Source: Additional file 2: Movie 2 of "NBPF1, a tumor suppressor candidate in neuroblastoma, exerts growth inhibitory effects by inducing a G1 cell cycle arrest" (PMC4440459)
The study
NBPF1 was first identified because a chromosomal translocation disrupts it in a neuroblastoma patient. The authors force its expression in cultured human cell lines and test whether and how it affects the cell cycle and cell fate.

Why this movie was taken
To follow the fusion protein EGFP-NBPF1 over time in living human embryonic kidney HEK293T cells, transiently transfected with a plasmid driving it from a CMV promoter. No drug was added. A separate movie shows control cells expressing EGFP-luciferase. Grey is the DIC (transmitted light) image of all cells, including those without visible EGFP; colour is EGFP fluorescence in pseudocolour, blue for low and yellow for high levels. Single panel, spinning disk microscope, 40x oil objective, 37°C, 5% CO2. Recording began 48 h after transfection, in fields chosen for EGFP-positive cells. One image every 10 min for about 15 h; the printed clock runs from 0 to 910 min. No scale bar is visible in the frames supplied.

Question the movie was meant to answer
How does the EGFP-NBPF1 signal in individual cells behave over time, and what do cells with and without the signal do during the recording, including whether they divide?

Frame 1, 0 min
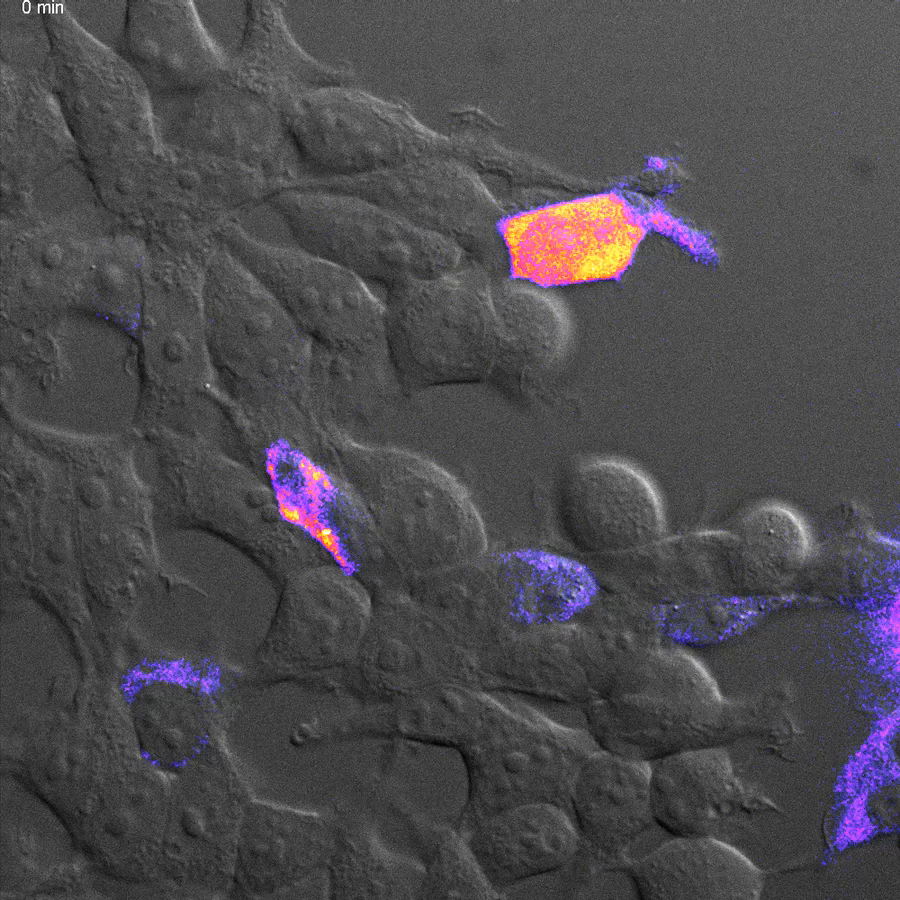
HEK293T cells grow as attached, overlapping islands and divide roughly once a day in good culture, so 15 hours should catch many divisions. Their SV40 large T antigen inactivates p53 and RB, which weakens two major brakes on the cycle. Transient transfection gives each cell a different plasmid dose, and the CMV promoter drives EGFP-NBPF1 accordingly. Unlabelled neighbours therefore serve as an internal comparison, although some may carry fusion protein below detection. The movie asks whether expressing cells keep their protein, divide or die.

At 48 h after transfection, expression is already strongly mosaic: one cell at the island's free edge is heavily loaded, a slender cell inside the island is intermediate and patchy, and several others are faint. In the fainter cells the fusion lies mainly in the cytoplasm and spares the nucleus, most clearly where it forms a cap and thin rim around a dark nucleus. The brightest cell has signal throughout, perhaps including the nucleus, though cytoplasm above and below could contribute. The slender cell's bright patches could be aggregates or crowded cytoplasm. Most unlabelled cells are spread, with visible nucleoli, indicating interphase. A few smooth, rounded unlabelled cells are probably entering or in mitosis, but no chromosomes are resolved, so loose attachment remains possible.

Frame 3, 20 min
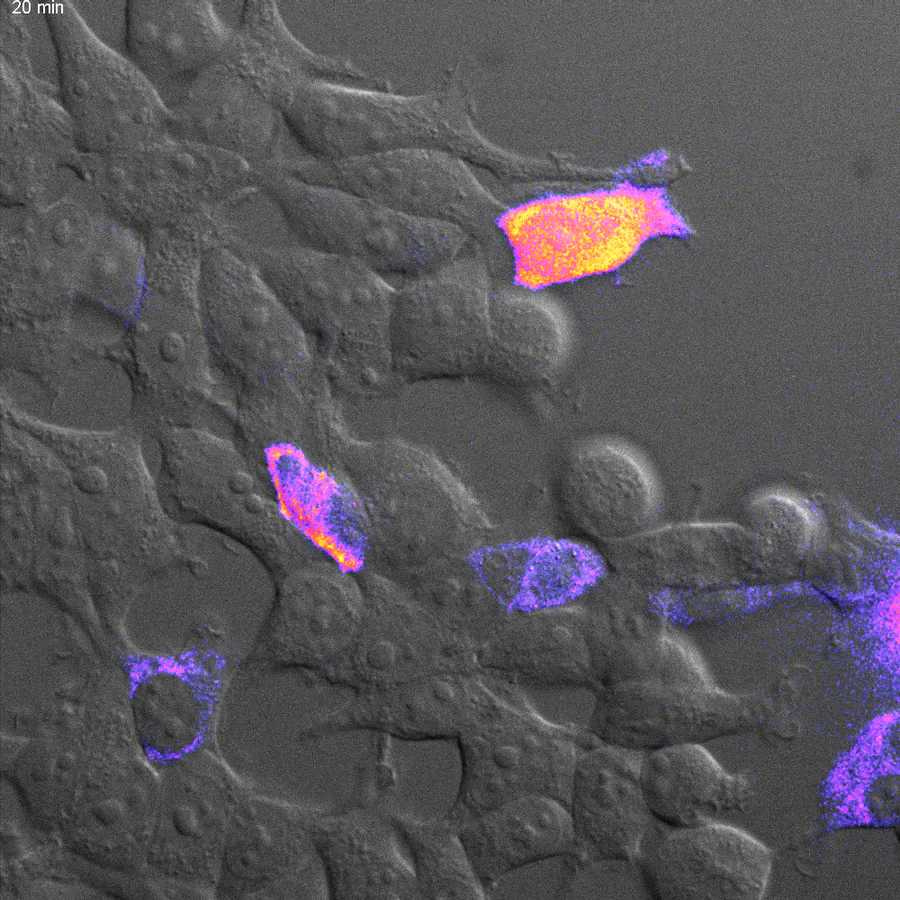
The cells keep their EGFP-NBPF1 over these 20 minutes while remodelling their shape, and no cell visibly divides or dies. The heavily loaded edge cell draws its narrow protrusion back into a broader, tapered front, probably by actomyosin contraction and changing adhesion, so high expression has not stopped its motility. In the slender cell, separate bright patches give way to a nearly continuous band along one side. That favours protein-rich, mobile cytoplasm over large fixed aggregates, though smaller assemblies remain possible.

The capped cell now shows a fuller cytoplasmic ring around a dark nucleus containing nucleoli, strengthening the case for nuclear exclusion in low expressors. This ring and the weak signal emerging in a neighbour of the edge cell could reflect accumulating protein, but the focal plane also seems to have shifted, so new synthesis is unproven. The large rounded unlabelled cell shows no cleavage furrow; 20 minutes is too short to rule mitosis in or out.

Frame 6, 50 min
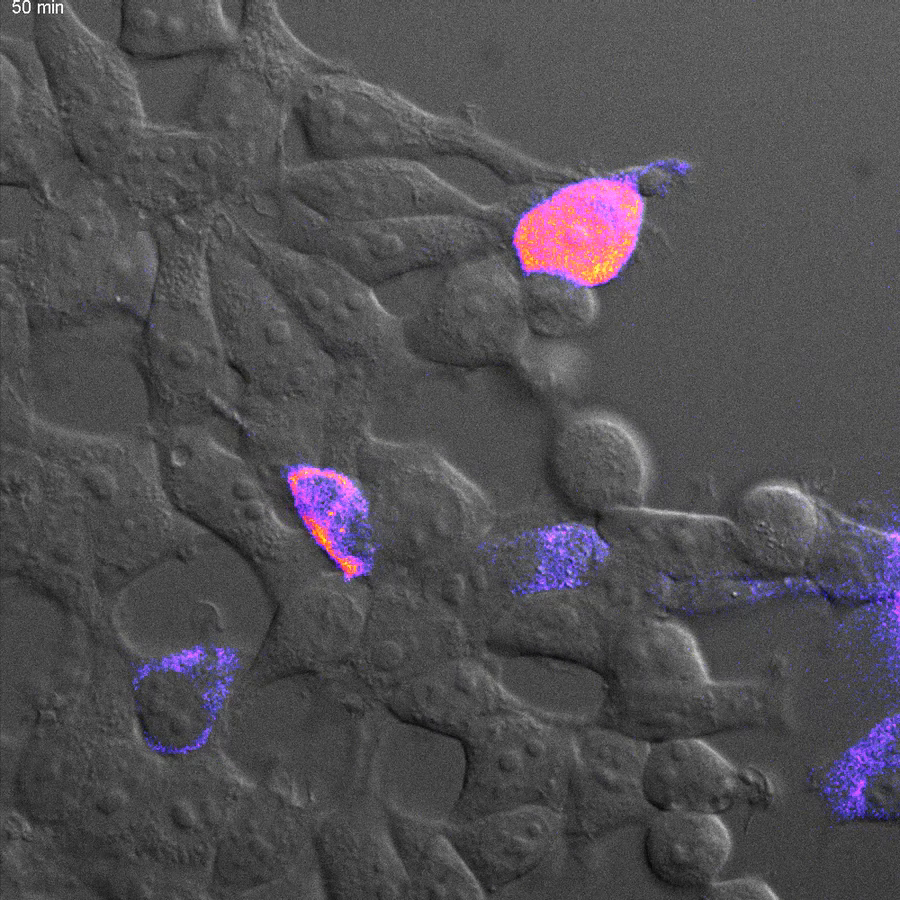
An unlabelled cell at the island's lower margin divides. It stays one smooth dome through 30 min, pinches at its waist by 40 min and is two touching daughters by 50 min, the pace expected of an actomyosin furrow. Another, just below the heavily loaded edge cell, has probably divided too: it stays a single large sphere through 40 min, but by 50 min a smaller rounded body and a second, blurred one lie side by side, as daughters at different heights would. No furrow was caught there, so a large bleb or partial detachment remains possible. Its flat, angular neighbour contracts into a dome, perhaps rounding for mitosis. The larger sphere farther along the margin still shows no furrow after 50 min.

The edge cell gradually withdraws its broad front and becomes compact. Its EGFP-NBPF1 signal is somewhat weaker, but bleaching, focus and changing thickness could explain this without protein loss. Rounding could precede mitosis or reflect weakened adhesion.

The slender cell shortens, and its fusion protein now borders a darker interior, probably the nucleus. The bright band therefore looks like cytoplasm crowded beside it, extending apparent nuclear exclusion to intermediate expression. No expressing cell has visibly divided.

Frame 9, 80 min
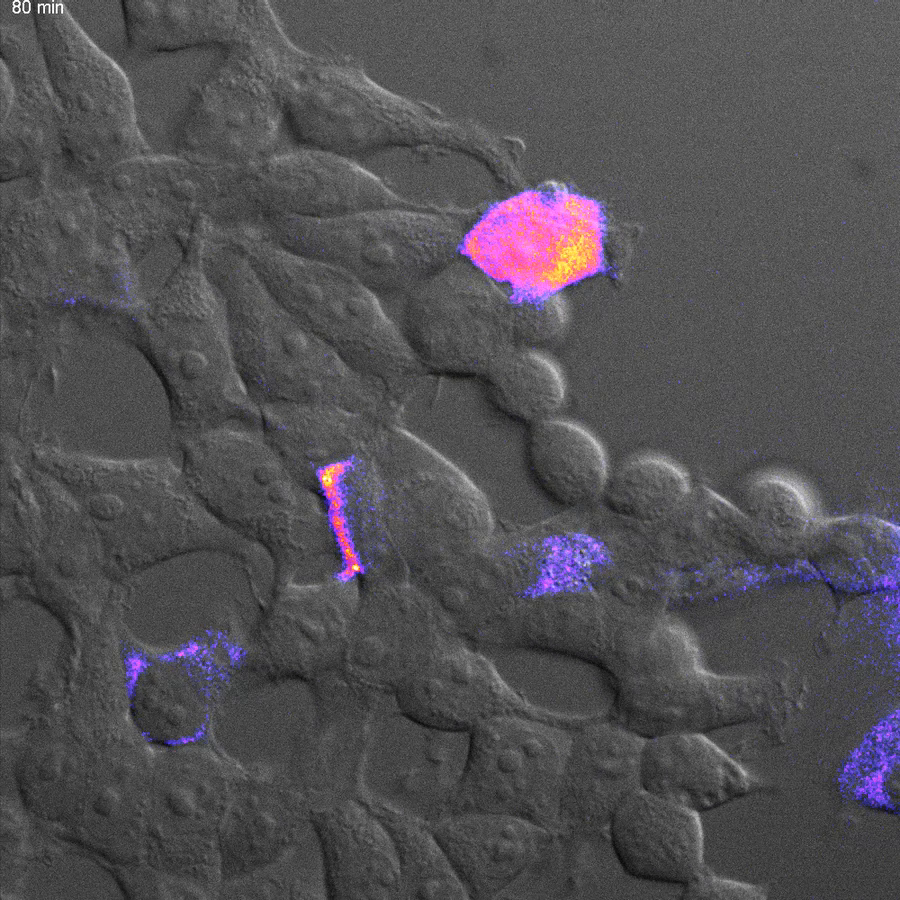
The larger unlabelled sphere on the margin, round since the start, has now divided. It is still single at 50 min, but two smaller, similar-sized spheres touch in its place by 60 min and separate over the next 20. Anaphase and furrowing thus fit within about 10 minutes, as expected of an actomyosin ring, and confirm that the earlier rounding was mitotic. The blurred body from the previous probable division settles into focus and stays round, which supports a daughter cell re-attaching rather than a bleb. The visible daughter of the lower-margin division becomes angular within 30 minutes as it starts to respread.

The heavily loaded cell draws back toward the island, ruffling and extending a weakly labelled process over its neighbour. Its EGFP-NBPF1 brightens at 60 min and slips back by 80 min, so these small swings fit changing shape or focus at least as well as protein loss.

In the slender cell, the fusion narrows to a strip beside a very faint area, probably through compression between neighbours or a focal change. No expressing cell divides.

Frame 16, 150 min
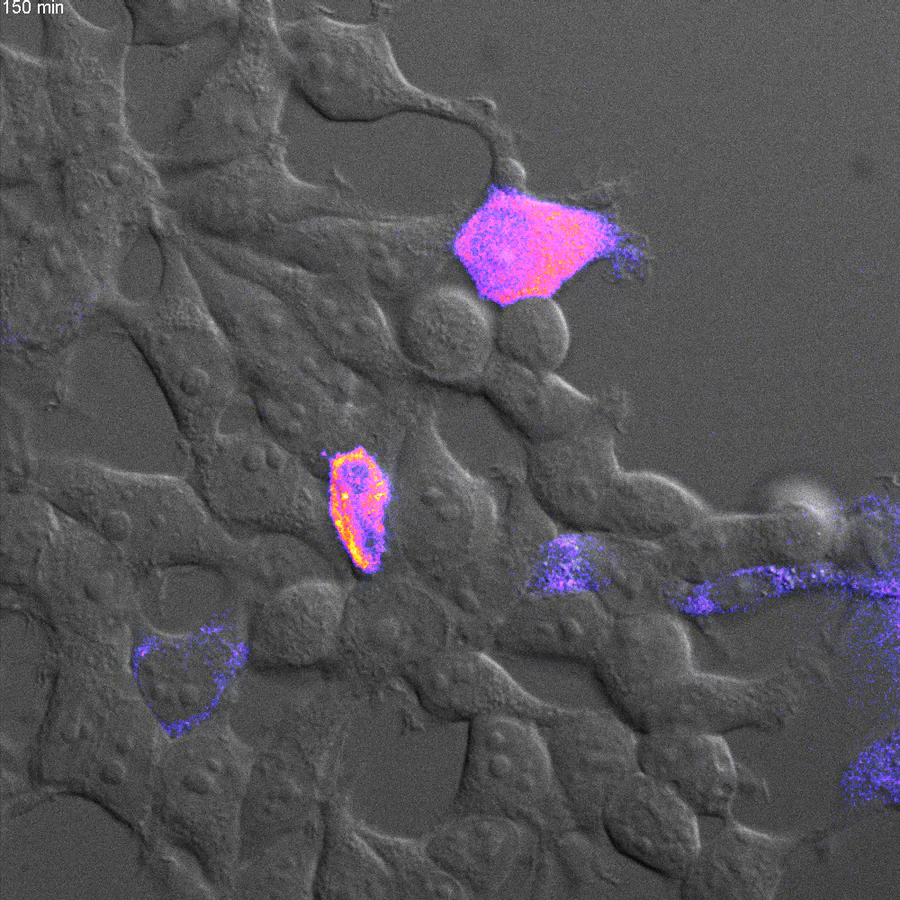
Another unlabelled cell has entered mitosis, while the daughters of earlier divisions return to interphase shape. The domed cell below the heavily loaded one rounds into a large, smooth sphere by 120 min and is still undivided at 150 min. Farther along the margin, young daughters flatten and put out ruffled edges within about an hour, as cortical tension falls and adhesions re-form. The daughter touching the loaded cell stays round, so sisters need not respread together.

The loaded cell becomes a smooth ovoid at 120 min, then spreads a ruffling front again without dividing. Its earlier compaction was therefore motility or an adhesion change, not mitosis. Its EGFP-NBPF1 dims slightly as it flattens, probably because the cell is thinner.

The slender cell's signal swings from strip to broad cell and back before filling out, which favours tilt or focal change over my earlier compression idea. The fusion now surrounds darker interior areas, probably including the nucleus. No expressing cell visibly divides.

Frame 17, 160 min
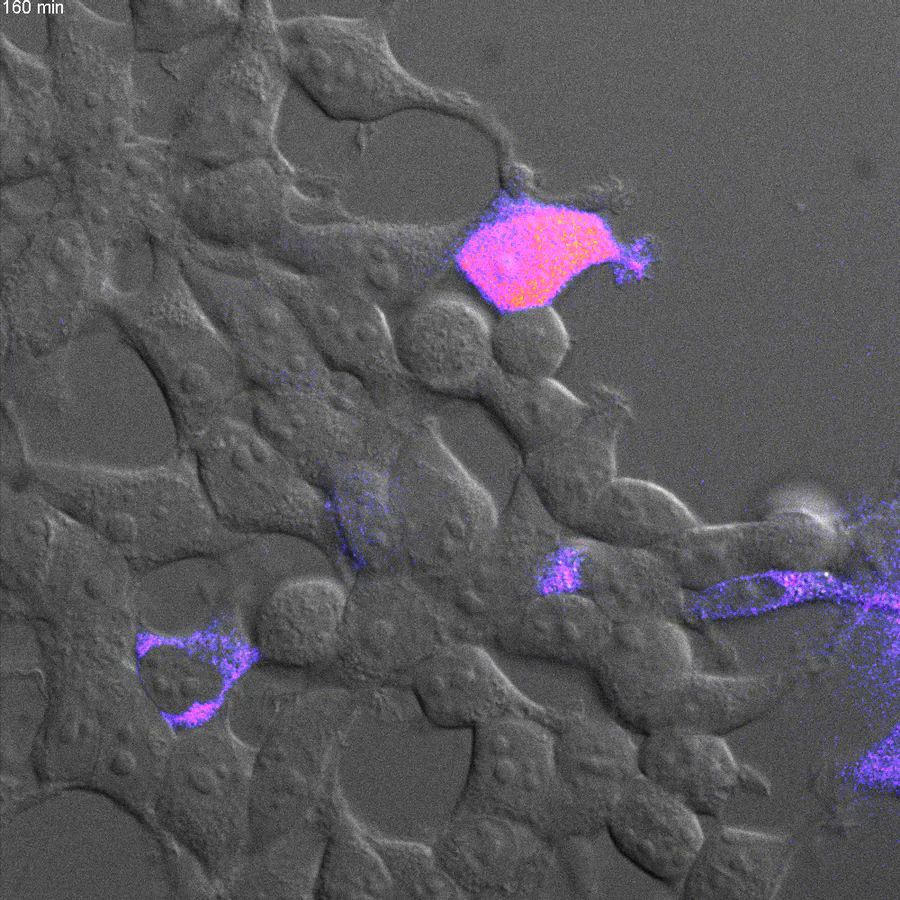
The slender cell loses almost all of its visible EGFP-NBPF1 within 10 minutes, leaving only sparse speckles where the fusion surrounded a darker interior at 150 min. Bleaching or normal protein turnover would hardly empty one cell this fast while others stay bright. The membrane may have ruptured and let soluble fusion escape, but no shrunken or fragmented corpse is visible. Alternatively, the cell left the thin optical section: the capped cell's cytoplasmic ring brightens around clearer nucleoli at the same time, suggesting a focal shift, and this cell's signal has swung before. Death is therefore unproven; a return of signal would argue against it.

The heavily loaded cell stays bright, and its front narrows to a stalk with a ruffling, labelled tip, so it remains motile without dividing. Below it, the unlabelled sphere remains undivided about 40 minutes after rounding, still compatible with mitosis. A faint central line could be a metaphase plate, though chromosomes are not clearly resolved.

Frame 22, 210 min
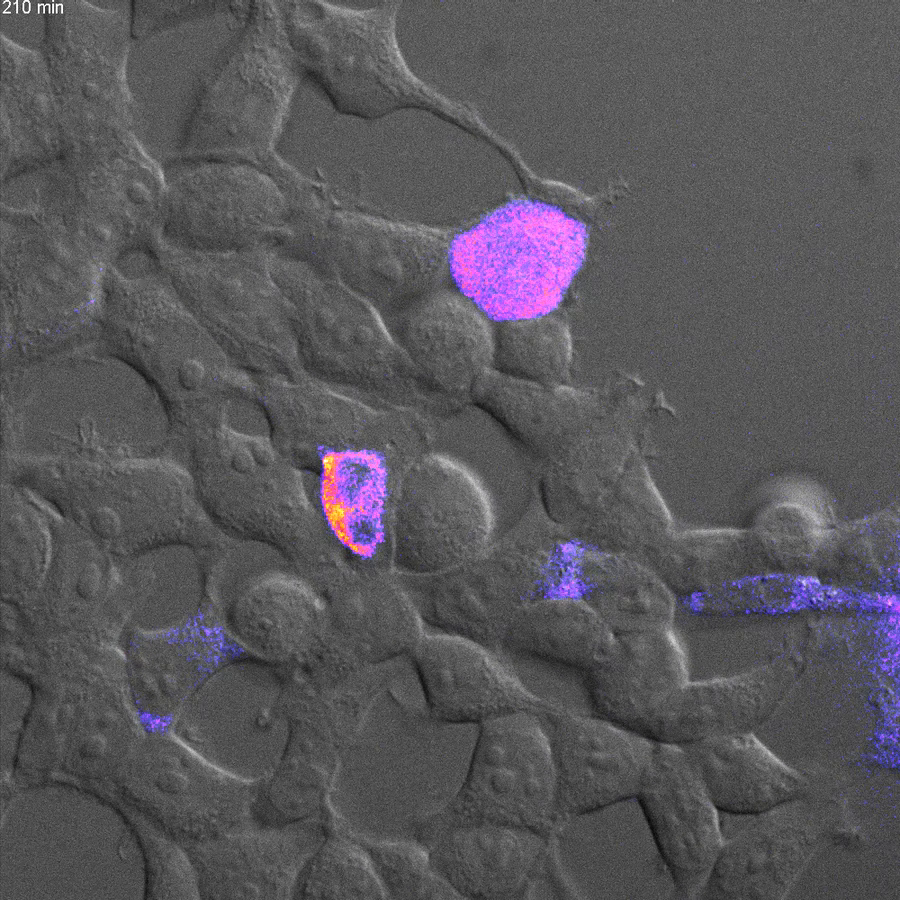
The slender cell has kept its EGFP-NBPF1, so my rupture suggestion was wrong: the signal is still nearly absent at 170 min, then returns strongly at 180 min and persists. Resynthesis could not plausibly refill the cell in 10 minutes. The capped cell's ring fades at the same step, so the focal plane probably shifted again. By 210 min the fusion surrounds two darker areas, perhaps nuclear lobes or vacuoles, with its densest cytoplasm along one flank.

The large unlabelled neighbour of the slender cell rounds up between 180 and 190 min into a smooth dome, probably entering mitosis as its cortex stiffens and its adhesions loosen. The sphere below the loaded cell is still undivided about 90 minutes after rounding, which suggests slow mitosis or weak attachment.

The loaded cell abruptly retracts its stalk by 180 min and stays compact without a furrow. Because it has rounded and respread before, this is not yet evidence of mitosis or death. Its EGFP-NBPF1 keeps dimming while it compacts, to roughly 60% of its starting level on the display scale, so thinning alone no longer explains the decline; bleaching or protein loss probably contributes.

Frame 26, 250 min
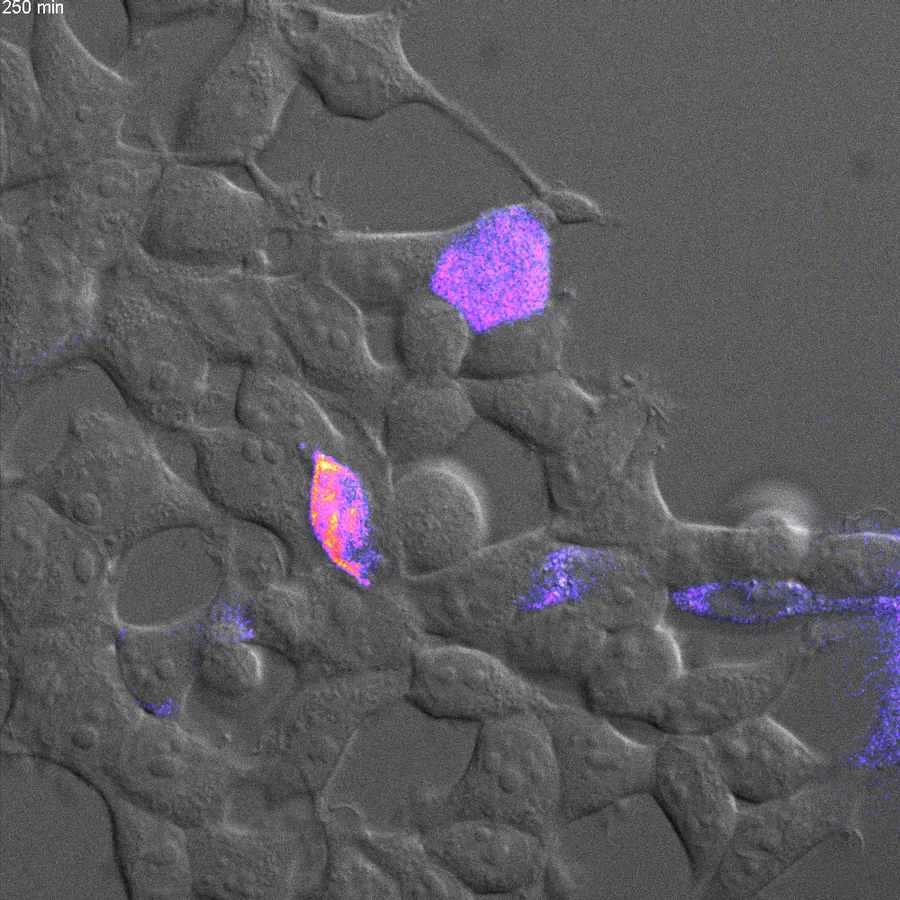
The sphere below the heavily loaded cell has completed a slow mitosis, which rules out the weak attachment I suggested earlier. It is still single at 220 min, about 100 minutes after rounding, but by 230 min two smaller daughters lie end to end. They become more angular by 250 min as they press against neighbours and start to re-attach. Touching a strongly expressing cell therefore did not prevent division. The unlabelled cell beside the capped cell, round since about 150 min, probably divides too: smaller bodies replace it between 230 and 240 min, though their different heights blur the outcome. The slender cell's neighbour stays round, about 60 minutes after rounding.

The capped cell stays attached with its nucleoli in view, yet its cytoplasmic ring is now far fainter than at 160–170 min. A slightly different focus could account for part of this, gradual loss for the rest.

The loaded cell dims further, makes brief protrusions and becomes polygonal without a furrow, so its compaction again was not mitosis. In the slender cell, the two dark areas disappear while the bright flank persists and the cell tapers. Changing tilt or focus probably explains this, so those areas cannot be called nuclear lobes. No expressing cell visibly divides or dies.

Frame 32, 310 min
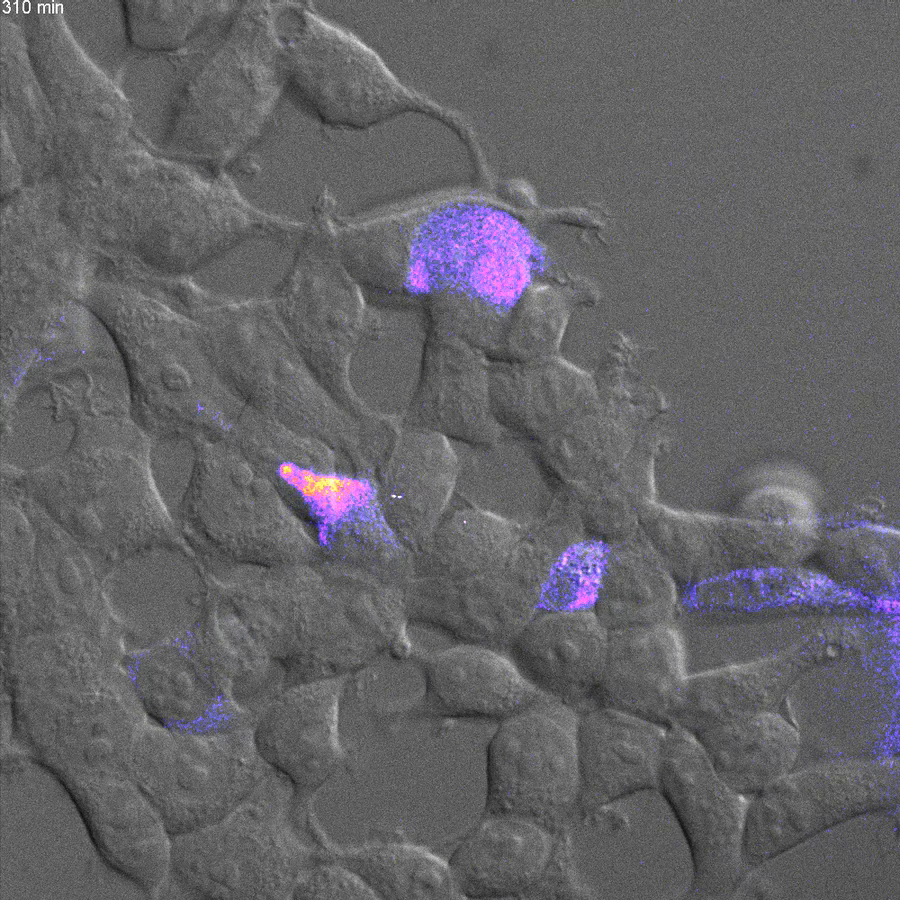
The unlabelled neighbour of the slender cell divides, confirming that its rounding was mitotic. It is still one sphere at 260 min, is deeply indented by 270 min, about 80 minutes after rounding, and is two separate daughters by 280 min. Both flatten and become angular by 310 min, while the earlier daughters below the heavily loaded cell respread in contact with it. Unlabelled cells thus keep dividing and re-attaching beside strong expressors.

The loaded cell rounds without a furrow, then broadens again. Its EGFP-NBPF1 has sunk below half of its starting level on the display scale and becomes uneven, strongest on one side, probably because that part is thicker. The slender cell stays bright under the same illumination, so uniform bleaching cannot explain the loaded cell's decline by itself.

The slender cell pushes out a blunt process as its densest signal shifts from the flank to that end, leaving a faint opposite side. This fits mobile, protein-rich cytoplasm moving with cell shape. A weaker expressor becomes compact and somewhat brighter, through crowding, focus or new synthesis. No expressing cell visibly divides or dies.

